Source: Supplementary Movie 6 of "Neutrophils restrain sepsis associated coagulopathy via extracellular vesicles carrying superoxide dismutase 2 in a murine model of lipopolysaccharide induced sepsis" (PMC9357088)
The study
The authors inject mice with lipopolysaccharide (LPS) to model sepsis, and test what neutrophils circulating in the blood do to clotting, to the vessel lining and to survival.

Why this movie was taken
It is part of the description of how neutrophils behave inside vessels of a living animal. The liver of an anaesthetised wild-type mouse is filmed by two-photon microscopy. Neutrophils are labelled by an intravenous PE-coupled antibody to the surface protein Ly6G (red). FITC-dextran (70 kDa), also injected intravenously, fills the blood space and shows the hepatic vessels (green). Dark areas carry neither label. Single panel. The text does not say whether this mouse received LPS. A clock printed in the frames runs from 0 to 353 s; the frame interval is not stated, and some frames in the file are repeats. Scale bar 10 µm.

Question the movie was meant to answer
How do Ly6G-labelled neutrophils behave within liver vessels over about 6 min, and what happens to the Ly6G signal over time?

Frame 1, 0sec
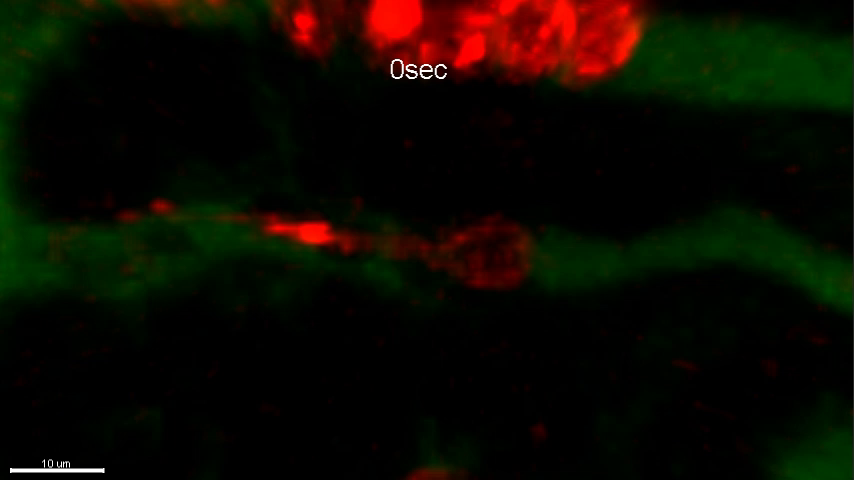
The liver's sinusoids are narrow capillaries running between plates of hepatocytes, which are probably the unlabelled dark tissue here. FITC-dextran marks the plasma. Neutrophils normally pass through, but the channels are about as wide as the cells, so they must deform, and in other work they readily stop and crawl along sinusoidal endothelium when inflamed. Ly6G is a GPI-anchored surface protein, so the antibody outlines the neutrophil's membrane and also any membrane the cell sheds. The movie asks whether that membrane stays with the cell.

At the start, one neutrophil, about 9 µm across, plugs the lower sinusoid, with dextran on both sides. Its Ly6G is dim and punctate over the rounded body, but continues into a thin strand some 30 µm long near the vessel wall. The strand carries an intense clump about 13 µm from the body and ends in small beads. This suggests membrane drawn out behind an anchored or crawling cell, with Ly6G concentrated toward its rear; a second, squeezed cell or debris already left there could look similar. In the neighbouring vessel, several neutrophils appear packed together, with patchy, very bright Ly6G. One frame cannot show direction of travel or shedding, and antibody cross-linking might itself contribute to the clustering.

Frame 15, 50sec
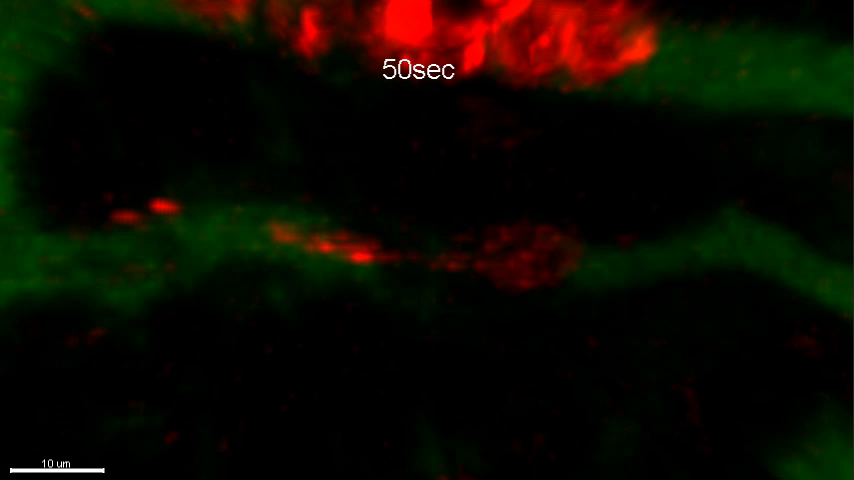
The neutrophil is migrating away from its tail, which settles the direction: the rounded body leads and the Ly6G-rich strand trails. The body advances about 5 µm in 50 s, roughly 6 µm/min, a speed typical of crawling and far slower than free transport in blood, so it is probably adherent.

The tail is being stretched. Its intense clump spreads into a row of smaller clusters, with the front end keeping pace with the cell while the rear end barely moves. The link to the body thins to a faint thread. Farther back, the two beads stay in place and the strand joining them to the clump disappears, suggesting that membrane has detached and stuck to the wall. A tether too thin to detect, or out of focus, could still connect them. Wall adhesion at the rear, pulled against by the advancing cell, would explain this; drag from blood flow may help.

The packed neutrophils next door shift only 1–2 µm, so they remain largely lodged.

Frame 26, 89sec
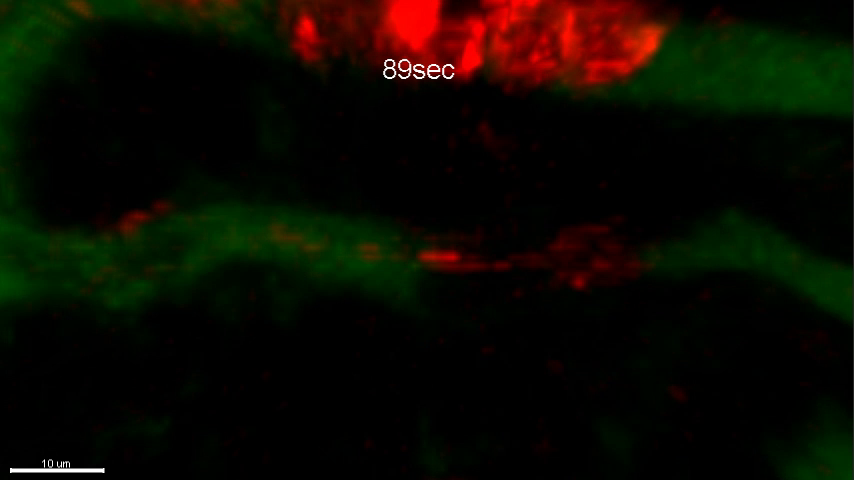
The neutrophil keeps crawling and speeds up: its leading edge advances about 7 µm in 39 s, roughly 11 µm/min. The brightest Ly6G cluster moves forward about 8 µm and stays a similar distance behind the body, so it is still mechanically coupled to the cell. Behind it, the once continuous row breaks into faint, nearly stationary beads, consistent with membrane left on the endothelium while the rest is pulled forward. Some Ly6G may instead have slid forward along the tail or left focus.

Dextran re-enters the vessel behind the advancing cluster but stays excluded between the cluster and the rounded body. The neutrophil's poorly labelled rear may therefore fill that gap, making the cluster part of its uropod, the contractile rear, rather than the far end of a bare tether as earlier notes implied. Local sinusoid narrowing could also exclude dextran.

The two older beads fluctuate in brightness but remain in place, supporting wall attachment. The packed neutrophils next door remain lodged.

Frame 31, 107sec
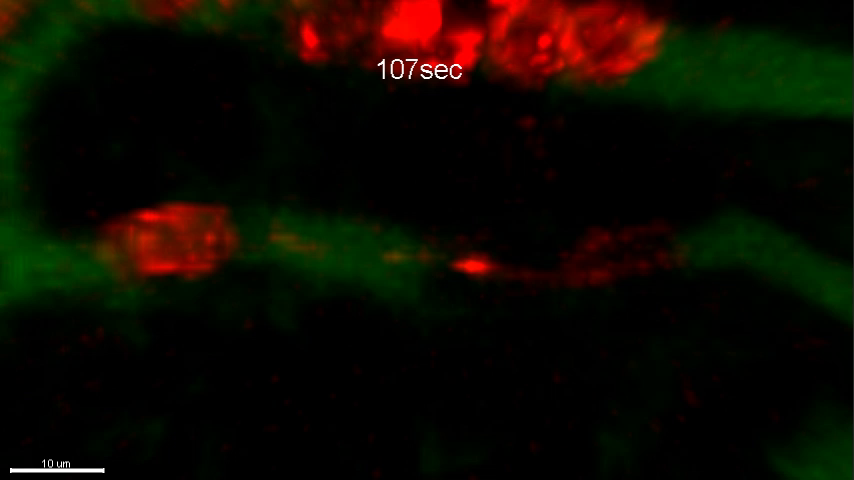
A second neutrophil enters the same sinusoid behind the crawling cell. It is first detected at 96 s, overlapping the dextran, so it was probably partly out of focus or moving during the scan. By 107 s it spans the channel as a body about 14 by 8 µm and largely excludes dextran. Its front has moved roughly 7 µm the same way as the first cell, so it may be squeezing in under flow; crawling cannot yet be told apart. Its Ly6G is bright around the body with no evident tail, in contrast to the first cell's dim body and concentrated rear. It now covers the wall-attached beads, so their fate is unclear; contact with them may be incidental.

The first neutrophil advances another 3–4 µm, about 12 µm/min, and elongates. Its rear cluster compacts and keeps pace, joined to the body by a clearer Ly6G link, supporting a contractile uropod. Faint beads stay behind, as deposited membrane would. The neighbouring neutrophils remain lodged.

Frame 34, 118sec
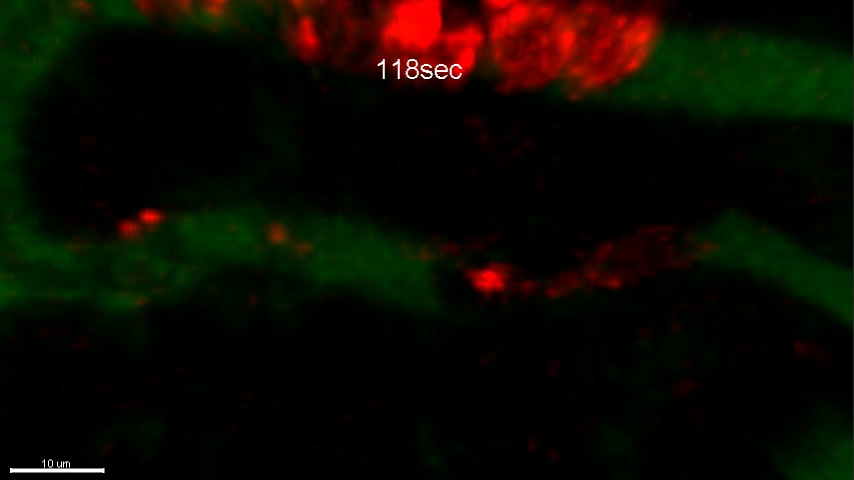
The second neutrophil leaves within 11 s, so it was at most briefly held in this sinusoid, unlike the slowly crawling first cell. Dextran refills its place, and no Ly6G-labelled body appears in the roughly 25 µm of channel between there and the first cell. It probably slipped back, entered a branch or moved out of the focal plane, so the earlier idea that it was squeezing in behind the first cell is not supported.

Two Ly6G beads lie against the wall where it had been. They match the older pair, and one coincides with a bright spot within the cell's outline at 107 s. Deposited membrane therefore probably withstood the contact, although fresh deposition by this cell is possible.

The first neutrophil's front advances about 3 µm and its rear cluster about 2 µm. The cluster rounds up and its link to the body becomes beaded, but they still move together. Faint beads persist behind it, and the neighbouring neutrophils remain lodged.

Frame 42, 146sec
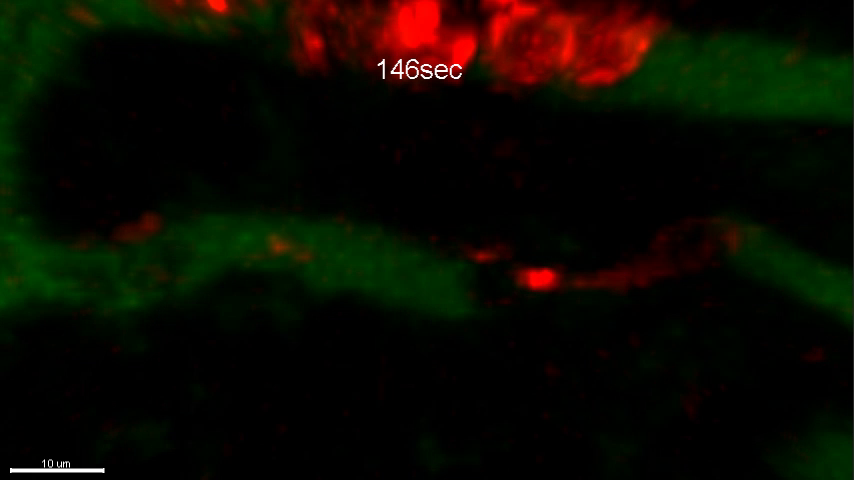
The crawling neutrophil is now pulling in its rear faster than its front advances. The Ly6G cluster moves forward about 5 µm in 28 s, roughly 11–12 µm/min, while the leading edge gains only about 3 µm, so the cell shortens by 2–3 µm. Actomyosin contraction of the uropod, as known in other crawling neutrophils, probably drives this, although bending out of the focal plane could mimic some shortening. The cluster also compacts, and its beaded link to the body becomes more continuous, so they remain coupled.

Behind the cluster, a faint Ly6G trail resolves into a small separate patch near the opposite wall. It shifts forward late in the interval, so it may be a retraction fibre still under tension rather than settled debris. Dextran lags behind the cluster, leaving a wider unlabelled gap; Ly6G-poor cell membrane may extend there, or an unlabelled blood cell may fill it.

Older deposits stay in place with fluctuating brightness, and the neighbouring neutrophils remain lodged.

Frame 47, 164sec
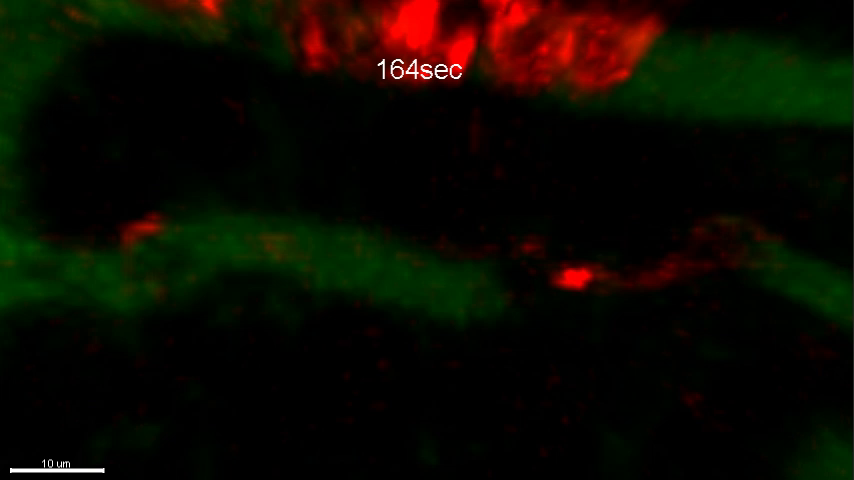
The crawling neutrophil shortens a little more and then moves as a unit. Over 18 s its Ly6G-rich rear cluster advances about 4 µm (roughly 13 µm/min) while its leading edge gains only about 2 µm. Nearly all of that difference arises by 153 s; from then on front and rear advance equally. The Ly6G link to the body persists, so a bout of rear retraction probably gave way to balanced front advance and rear pulling, although the bend in the sinusoid could mimic part of the shortening.

The small patch behind the cluster also advances about 4 µm, leaving faint Ly6G traces along the wall. It is therefore still mobile and probably attached to the cell, making settled debris unlikely. Dextran follows at nearly the same pace, keeping the unlabelled gap about 5 µm long. A gap that travels with the cell favours Ly6G-poor rear cytoplasm, with the patch perhaps on its surface, although a blood cell following close behind could look similar.

Of the older deposits, the farther one stays in place and brightens while the nearer one fades to a diffuse haze; loss of membrane and a focus change cannot be separated. The neighbouring neutrophils remain lodged.

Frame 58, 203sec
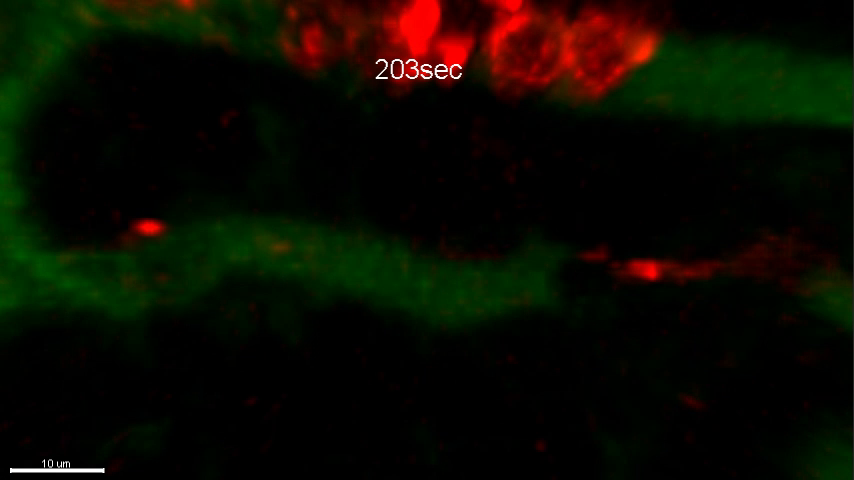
The neutrophil keeps crawling and gradually shortens again as its rear catches up. Its Ly6G-rich cluster advances about 8 µm in 39 s (about 12 µm/min), faster late in the interval, while the front gains about 6 µm. Rear contraction probably contributes; the body's dim, indistinct Ly6G makes front movement less certain.

The small patch behind the cluster at first lags, then fades and reappears about 7 µm ahead of its starting point. This catch-up suits a fibre stretched by wall adhesion and then released, but a focus change could explain the brief fading. Faint Ly6G beads remain along the wall as dextran refills the lumen beside them, supporting deposition of some membrane while most of the bright rear signal stays with the cell. The unlabelled gap still travels with it.

The farthest deposit becomes compact but stays put, and a weak spot persists nearer the cell. Two lodged neighbours show membrane labelling around their circumference, unlike the crawler's rear-concentrated Ly6G.

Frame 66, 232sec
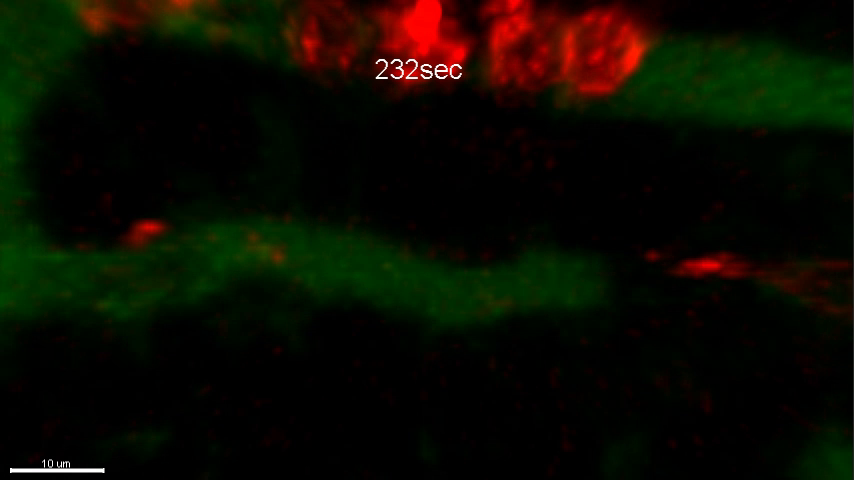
The neutrophil keeps drawing its rear along the sinusoid. The Ly6G-rich cluster advances about 6–7 µm in 29 s (roughly 14 µm/min) without a clear pause. The Ly6G link between cluster and body shortens, consistent with uropod contraction. The front is now leaving the field and no dextran is visible ahead of it, so shortening of the whole cell can no longer be measured.

The small patch stays about 6 µm behind the cluster while shrinking to a spot. This near-constant spacing supports a physical connection to the cell, by a membrane too poorly labelled to see. The shrinkage could reflect fibre retraction, membrane loss or a focus change. Dextran advances only 4–5 µm, so the unlabelled gap widens slightly; this fits a Ly6G-poor rear, but a blood cell following behind is not excluded.

The farthest deposit changes shape but stays put, and the weaker spot also persists, as wall-attached membrane would. The outermost lodged neighbour loses its pointed edge and rounds up without leaving.

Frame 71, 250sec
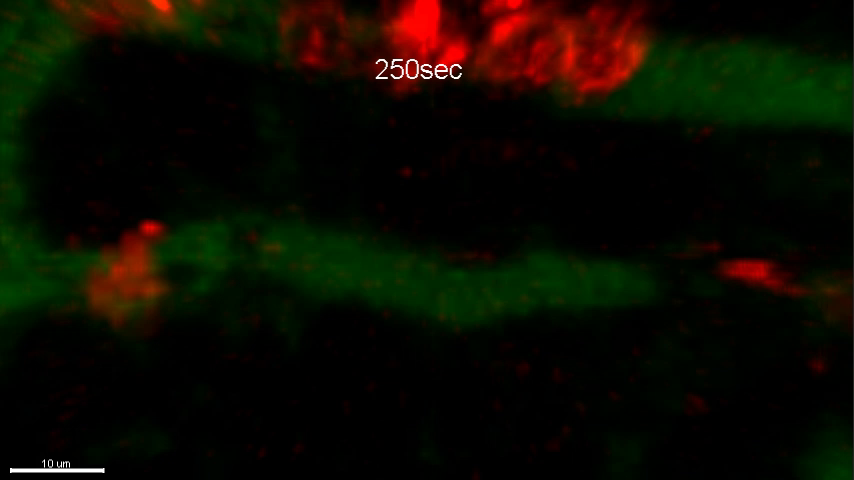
A neutrophil arrives in the sinusoid far behind the crawler, about 9–10 µm across. It is absent from the previous new image, 11 s earlier, and has come farther than crawling would carry it in that time, so blood flow or movement from another plane probably delivered it. Its diffuse Ly6G overlaps dextran, suggesting it is only partly in the imaged plane or moved during the scan. It touches the farthest deposit, which remains a distinct bright spot. This is where the transient cell stopped at 107 s, so the wall or deposited membrane may catch cells here, but one frame cannot separate capture from passage. Dark patches in the nearby dextran are probably unlabelled blood cells.

The crawler continues out of the field, its Ly6G-rich rear advancing about 5 µm in 18 s (roughly 15 µm/min). The small patch moves with it and becomes a faint streak close behind, supporting attachment and retraction. Dextran keeps pace, so the gap stops widening. The weaker nearer deposit fades late, through loss, displacement or defocus. The lodged neighbours stay put, though their outlines blur.

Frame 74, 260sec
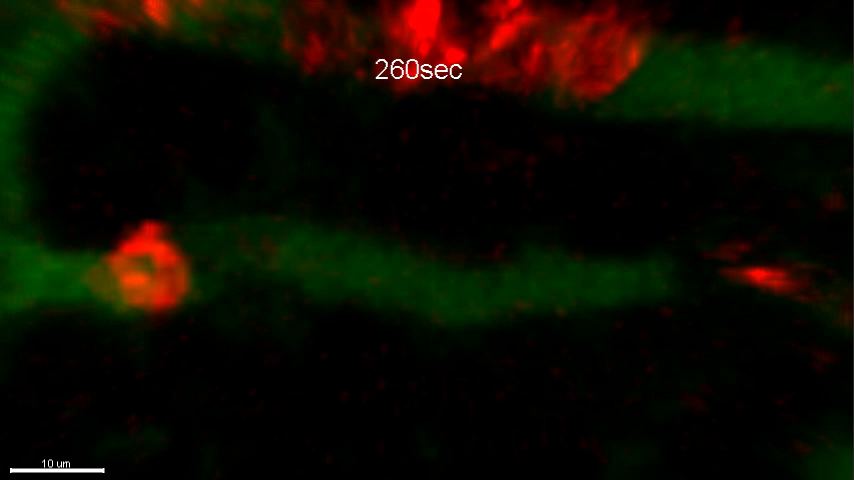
The newly arrived neutrophil is now held in the sinusoid and probably plugs it. It settles into a round cell about 9 µm across, only about 2 µm further along, with Ly6G around its circumference, as expected for surface label on a cell that has stopped or come into focus. No new image was recorded until 260 s, so whether it stopped abruptly is unknown.

Dextran stays bright on the side it came to rest against but dims just beyond it, consistent with a plug limiting plasma passage; unlabelled blood cells or a focus shift could also dim it. The farthest deposit now merges with the cell's upper margin, so contact is closer, but adhesion to it remains a guess.

The crawler's Ly6G-rich rear advances only 1–1.5 µm (roughly 6–9 µm/min), slower than before. Its trailing streak gains 2–3 µm and closes on it, supporting retraction of an attached fibre. Dextran gains about 2 µm, narrowing the gap. The neighbouring neutrophils remain lodged.

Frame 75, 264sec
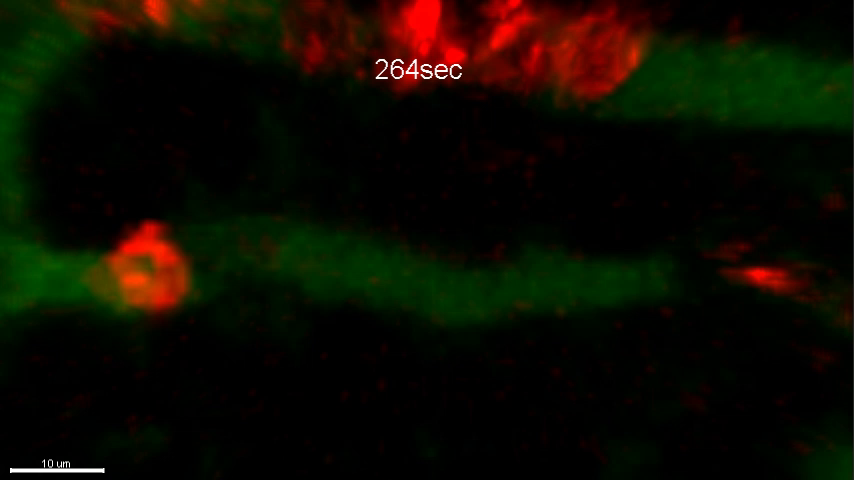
No new behaviour of the neutrophils can be read from this interval: the image at 264 s repeats the one at 260 s, matching even in the fine speckle noise of the unlabelled tissue, which would differ in a fresh scan. The unchanged round neutrophil therefore adds no evidence that it is firmly held, and the crawler's motionless Ly6G-rich rear does not mean that it has stopped. At its recent pace of roughly 6–15 µm/min, that rear would have moved about 0.4–1 µm in 4 s.

Because repeated images can make movement look uneven, the slowing of the crawler noted at 260 s should be treated as tentative. Whether the new neutrophil stays, crawls or slips away, and whether the deposit beside it remains on the wall, must wait for the next new image.

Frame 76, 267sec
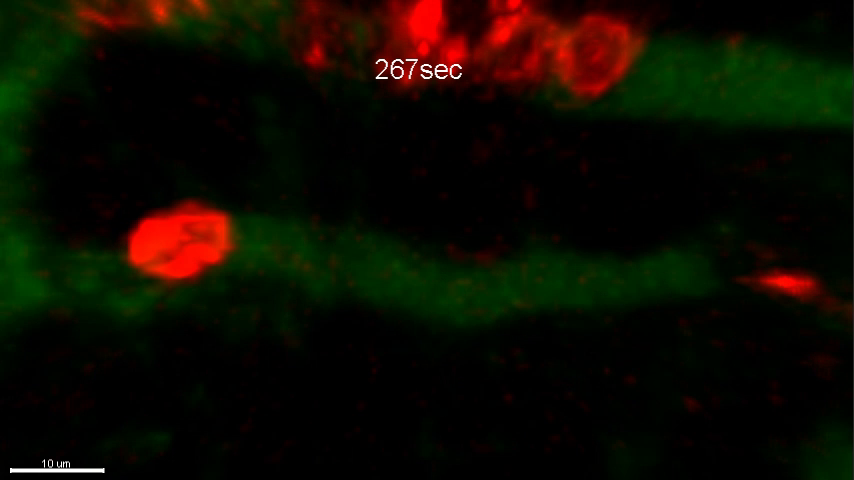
The newly arrived neutrophil is not firmly held: it has moved about 4 µm along the sinusoid toward the crawler and against the opposite-side wall, where the old deposit lay. New scans come about every 9 s, so this is roughly 25 µm/min or more, about twice the crawler's pace. Flow pushing a loosely attached cell is likelier than crawling, though a second neutrophil could have replaced it.

The cell elongates to about 11 by 8 µm, as squeezing would require. Its Ly6G turns intense and nearly fills the outline, crossed by dark grooves, probably because the plane now grazes folded surface membrane. Dextran weakens behind it but fills the lumen ahead and faintly lines its far side, so the plug proposed at 260 s was at most partial or brief. A faint dextran-poor band now lies farther along, probably an unlabelled blood cell that has got past. The deposit is hidden under the cell.

The crawler's Ly6G-rich rear gains about 2.5 µm and its streak is no longer distinct, consistent with retraction; the slowing noted at 260 s did not last. The neighbours stay lodged.

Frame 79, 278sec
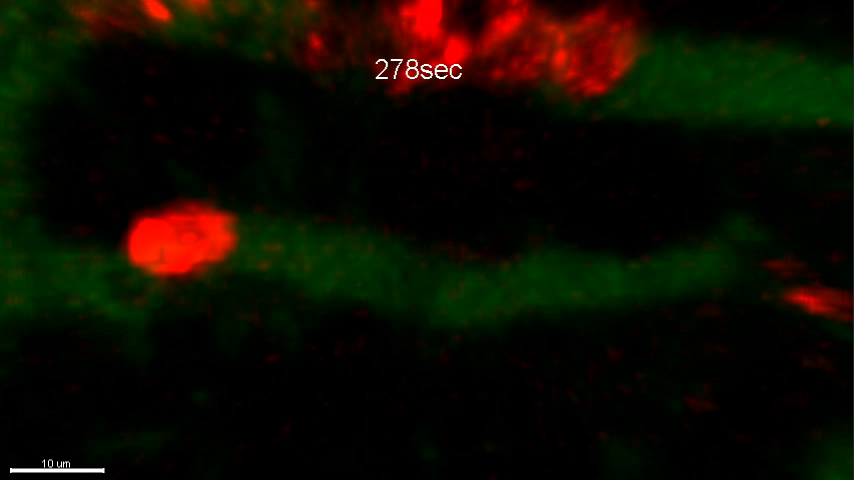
The neutrophil that slid forward by 267 s is now holding its position. Only repeats of that image were recorded until 278 s, but across those 11 s its rear margin stays put and its front extends about 0.5 µm, far slower than the earlier jump. It has therefore probably wedged or adhered again, moving by slip and arrest. Its Ly6G stays intense, while the dark grooves shrink, through membrane smoothing or a slight focus change. Ahead of it the dextran-poor band moves about 9 µm toward the crawler, so blood there is drifting forward at about 1 µm/s while the neutrophil stays behind.

The crawler's Ly6G-rich rear moves on by about 3–4 µm (roughly 16–22 µm/min) and is now cut by the field edge. That is about a third of the band's speed, so some plasma may be leaking past the crawler. A small Ly6G patch beside it brightens and advances about 2 µm, so the trailing membrane was not fully retracted, as the 267 s note suggested. Dextran follows by about 3 µm and spreads toward the opposite wall, as a lumen vacated by a cell would refill.

The outermost lodged neighbour stays, its membrane ring now patchy, probably from a focus shift.

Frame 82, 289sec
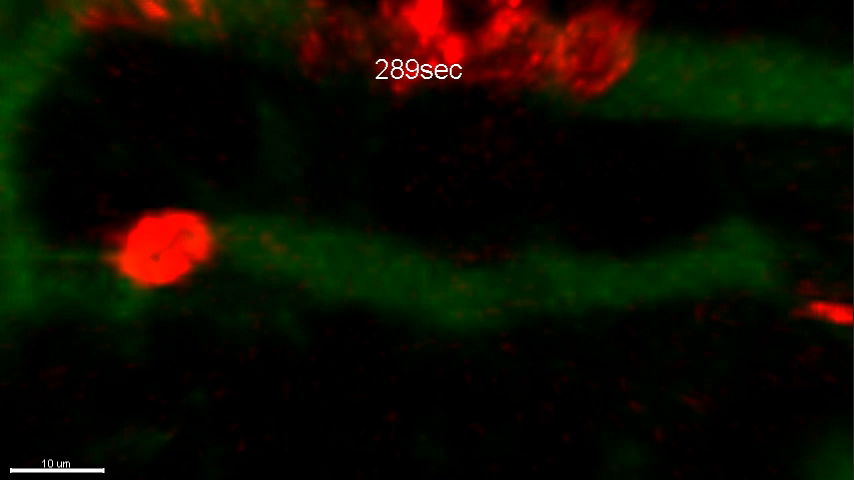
The recently arrived neutrophil rounds up and slips back about 2 µm, away from the crawler, so its arrest was not firm. Its front withdraws about 2.5 µm while its rear margin shifts back about 1 µm, and the cell shortens from roughly 12 to 10 µm. Because only repeats were recorded until 289 s, the change may have been quick. Cortical tension rounding a loosely held cell could explain the shortening. The backward shift runs against the blood in this sinusoid, where the dextran-poor band ahead has moved another 10 µm or so toward the crawler. Recoil on a rear adhesion or active movement by the cell is therefore likelier than reversed flow, although flow at the nearby vessel junction could differ. Faint Ly6G wisps now extend from its rear and could be tethers, or old deposits uncovered. Its Ly6G stays intense, with only a thin remaining cleft.

The crawler's Ly6G-rich rear advances about 2–3 µm and dextran follows by 2–3 µm. The small patch beside it is lost from view, by retraction or defocus. The outermost lodged neighbour regains its membrane ring, supporting a focus change at 278 s.

